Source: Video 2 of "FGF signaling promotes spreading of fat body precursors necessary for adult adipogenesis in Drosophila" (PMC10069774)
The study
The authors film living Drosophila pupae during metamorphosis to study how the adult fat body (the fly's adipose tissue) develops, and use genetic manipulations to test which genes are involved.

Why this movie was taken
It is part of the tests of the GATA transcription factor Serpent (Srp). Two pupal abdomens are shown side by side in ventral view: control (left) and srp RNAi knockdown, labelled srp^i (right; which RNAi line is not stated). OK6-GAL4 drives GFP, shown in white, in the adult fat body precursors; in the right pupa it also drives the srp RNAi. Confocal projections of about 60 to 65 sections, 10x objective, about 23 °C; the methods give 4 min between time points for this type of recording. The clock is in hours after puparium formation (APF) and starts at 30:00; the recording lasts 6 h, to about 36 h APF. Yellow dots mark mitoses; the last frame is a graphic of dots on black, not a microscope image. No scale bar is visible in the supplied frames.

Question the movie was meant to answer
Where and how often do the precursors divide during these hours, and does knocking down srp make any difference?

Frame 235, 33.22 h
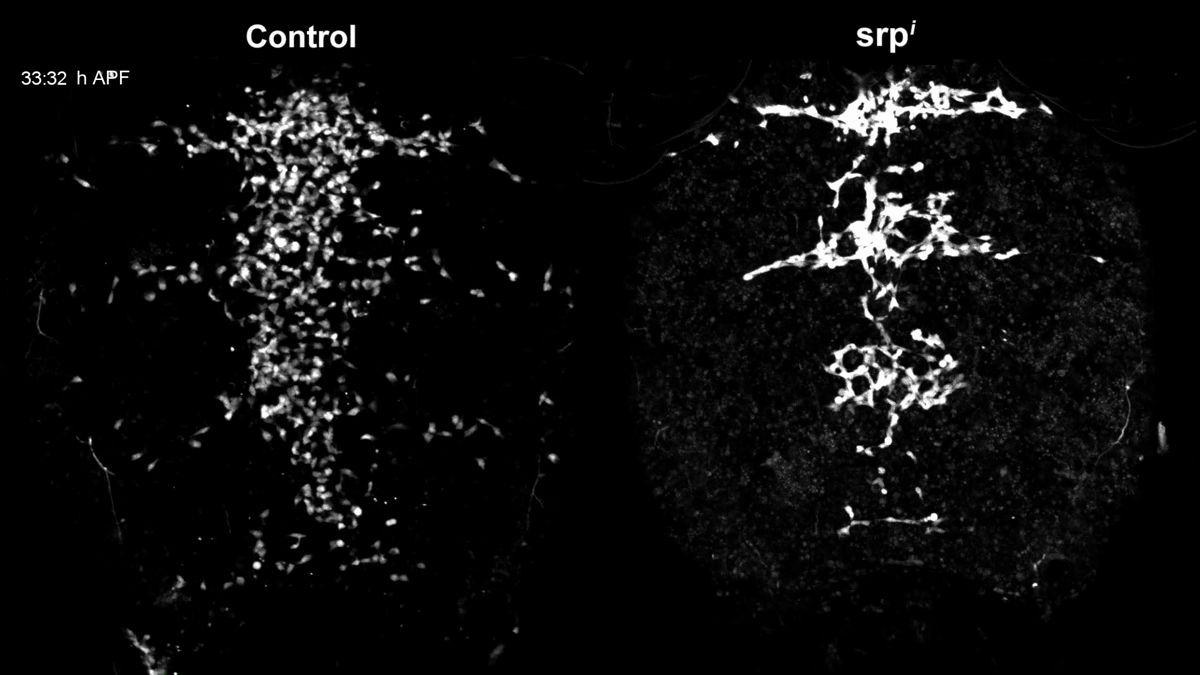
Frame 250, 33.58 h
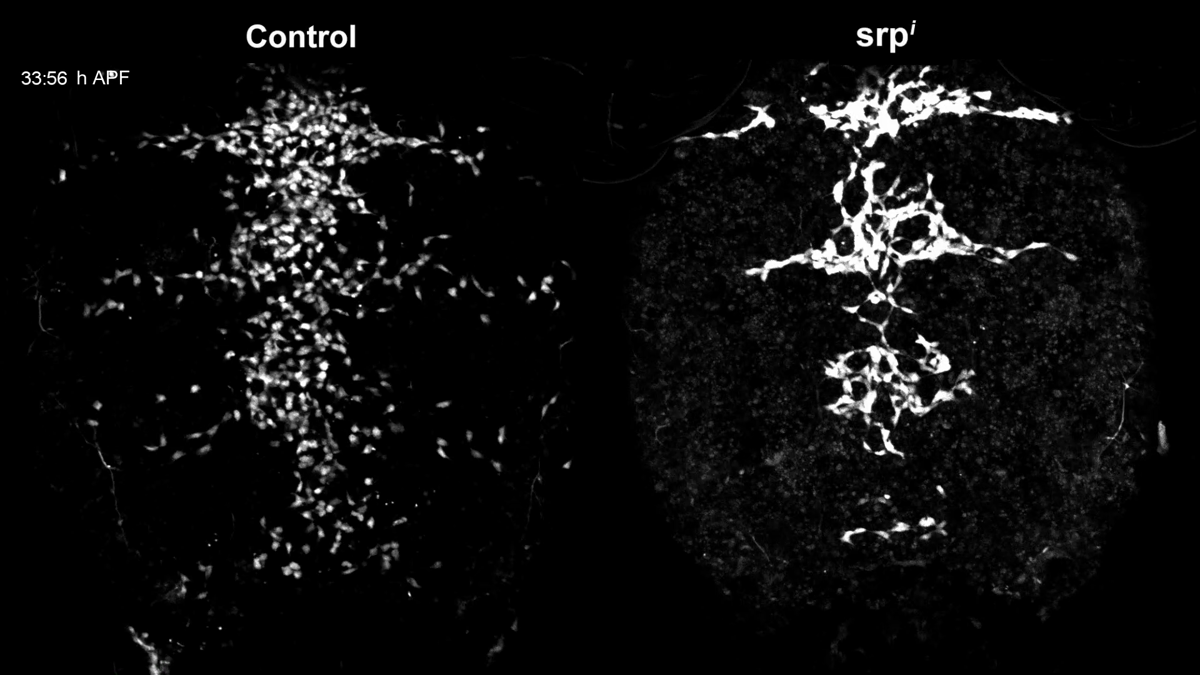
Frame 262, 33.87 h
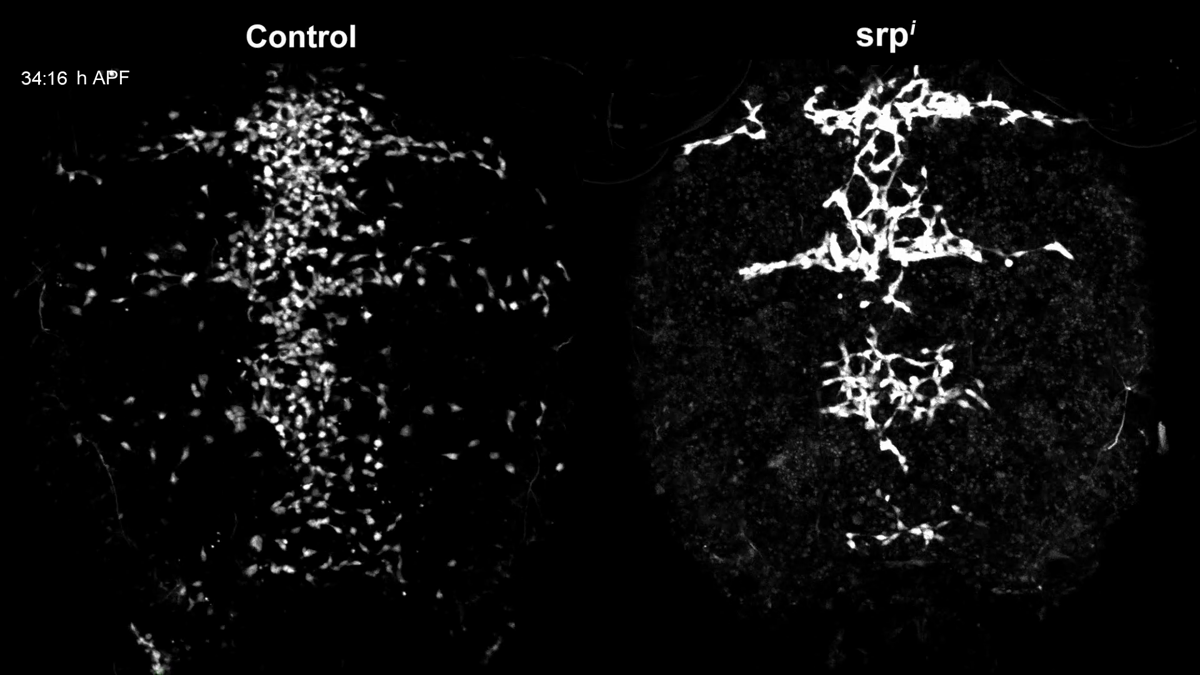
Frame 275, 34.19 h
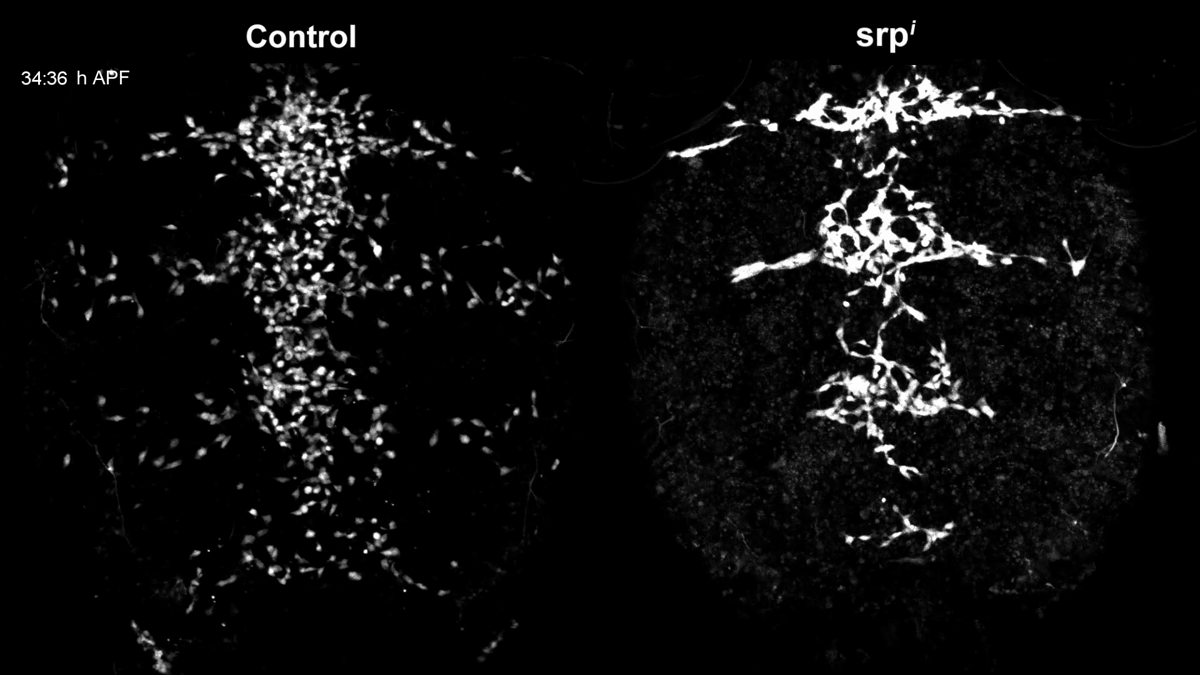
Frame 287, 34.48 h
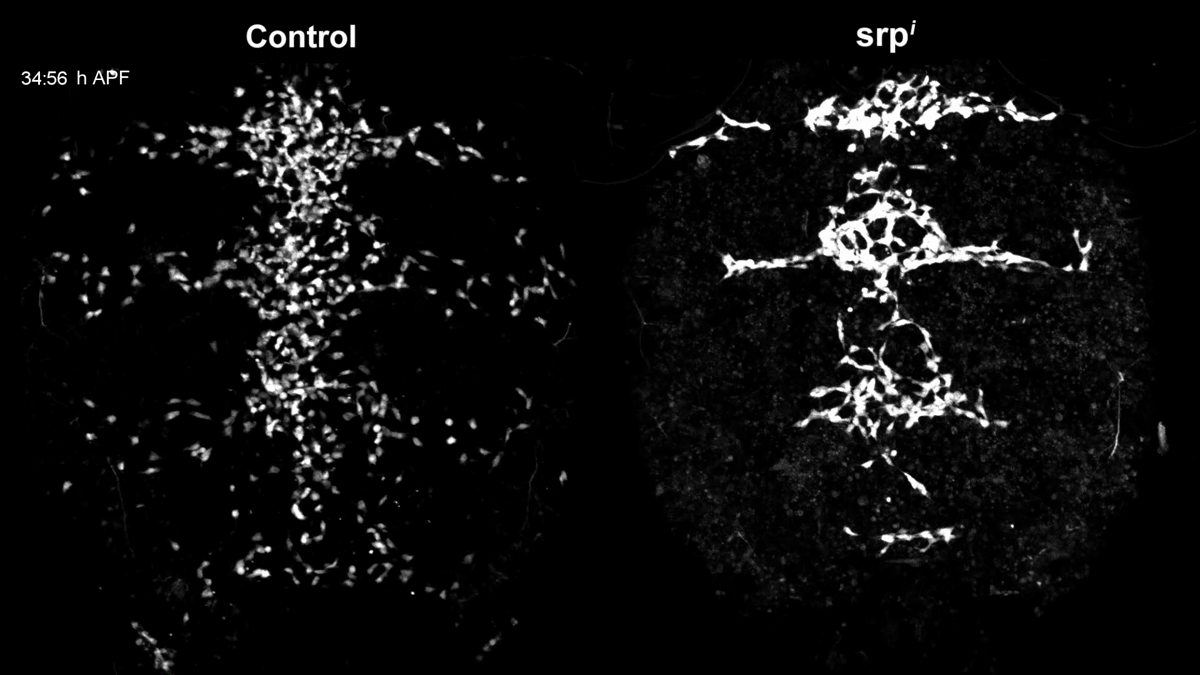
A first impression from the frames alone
Lateral arms leave from the posterior edge of each midline group, leaving a dome of rings in front. Seen: from about 33:32 the band has a nearly straight posterior edge that continues into both arms, with looped cells piled in front of it toward the head. From about 35:00 the posterior group takes the same shape, with a flat base, two arms from its ends and rings ahead. The anterior group's arms also run low on its cluster. Inference: the repeated polarity suggests a lateral path or permissive border at one fixed position in each segment, such as a segment boundary, muscle edge, nerve or matrix strip, so cells spread only where they touch it. The notes describe segment-like levels but not this polarity. The dense control mesh may hide the same rule. Alternatively, tailward pull or drift gathers cells against a barrier at each posterior edge.

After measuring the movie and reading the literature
Fat precursors' side arms leave low on clusters
In one fly pupa with fewer fat precursor cells, two of three midline cell groups send their side arms out near the rear of the group with most cells ahead of them, and one control pupa measured later shows a similar one-sided band in one of two segments.

Adult fat precursors draw in to the pupa's ventral midline at about 32 h, then spread sideways. The first reader noticed that in the srp knockdown the side arms leave from the tail edge of each midline group, with rings of cells ahead.

Limits first. There is one knockdown pupa. No movie labels a segment border, muscle, nerve or matrix during spreading, so the proposed path or border is untested. The control at 34-36 h does not show the polarity: at its band levels 55-65% of signal lies ahead, within the 35-70% found at arbitrary positions. In the knockdown arbitrary positions range from 13 to 97%, so asymmetry alone is weak evidence.

What is seen holds for two of three groups. In the middle band, arms lie 0.70-0.85 of the way toward the tail of the cluster, and 71-78% of nearby signal lies ahead of its densest line. The posterior group changes shape. At 33:08-33:56 only 40-44% of its core lay ahead. By 34:56 it had two arms at 0.72-0.83 and 74-82% ahead. Its mass moved tailward within an unchanged extent while a static rod stayed within about 1 px, so specimen drift is not the cause. Thresholds of 60-200 agree despite saturation. The anterior group fails (56-62%, cut by the view), and a thin midline chain lies behind the bases, so this is a dense rear line and not a strict edge.

Is it special to the knockdown? Probably not, but the evidence is uneven. The same control pupa continues to 40 h in S3. Bands emerge there at the arm levels, separated by cell-free ovals. Beside the midline, band 2 has 70-86% ahead; band 3 has 48-67%; at the midline itself neither is consistent (47-70%). That is one of two bands. Figure 2D's wild type shows a flat rear row in one band, by eye only.

The favoured reading is a normal repeated ventral level where cells collect and leave sideways. Sweeping of cells into a seam between growing histoblast nests remains a serious rival, as do tailward movement to a stop line and chance.

The source paper pictures the bands (Figures 2D, 4A) and explains spreading by repulsion and directional bias. Retrieved passages do not mention rear placement. Figure 2D's knockdown is this same animal mirrored. Six searches found nothing closer.

What is left as new is a small geometric regularity. Several sparsely labelled pupae with engrailed, muscle and matrix markers would decide it.

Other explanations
1. Tissue convergence sweeps cells into a seam (about 22%). For: the paper says midline convergence coincides with histoblast nests replacing larval epidermis. Against: group 3 takes its shape after 34 h, when the midline column is already narrow. Not excluded; no epidermal marker.
2. Tailward migration or pull against a stop line (about 10%). For: group 3's mass does move tailward 30 px. Against bulk drift: static rod, fixed group 2 median, fixed group 3 head limit. Active movement is not excluded.
3. Chance arrangement in one animal (about 13%). For: 2 of 3 groups, 1 pupa, wide range for arbitrary positions, control band 3 weak. Against: arms on both sides, dense line and later control band 2 agree.
4. Knockdown-specific chaining (about 4%). For: cells in the knockdown form thicker connected chains, and rings are most obvious there. Against: bands at similar spacing in wild type.
5. Display artefact (about 1%). Saturation is real, but asymmetry holds at thresholds 60-200.

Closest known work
Nearest paper opened: PMC10069774, the source. Same: cells, pupa, ventral convergence, lateral spreading, pictured segmental bands. Left as new: only the placement of arms toward the rear of two midline groups, with rings ahead.
Seen only as search results, not opened: PMC11664169, segmentally repeated larval haemocyte compartments, a different cell and stage; PMC4761371, review of contact inhibition of locomotion, no pupal fat; PMC4538364 and PMC8967408, histoblast growth and matrix breakdown in the pupal abdomen, no fat precursors. Embryonic haemocyte spread from the ventral midline is a memory lead, not tested.

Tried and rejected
Frame drift: rejected (static rod). Saturation as cause: rejected by threshold sweep. All three groups: rejected for group 1. A strict rear edge: rejected, chains lie behind. Control polarity at 34-36 h: tested, not found above arbitrary positions. Statistical rarity of the knockdown asymmetry alone: not supported, arbitrary positions span 0.13-0.97. Figure 2D as a replicate: rejected, same pupa mirrored (by eye). S4 clumps as landmark: not registered. Group 3 arm values at frames 170-207 (rel 0.04-0.28) would place the base headward; those frames precede real arms, when the arm window catches the still-wide cluster, but they show that the rearward position is acquired late. Six literature searches found nothing closer; absence from other literature is only that strong.

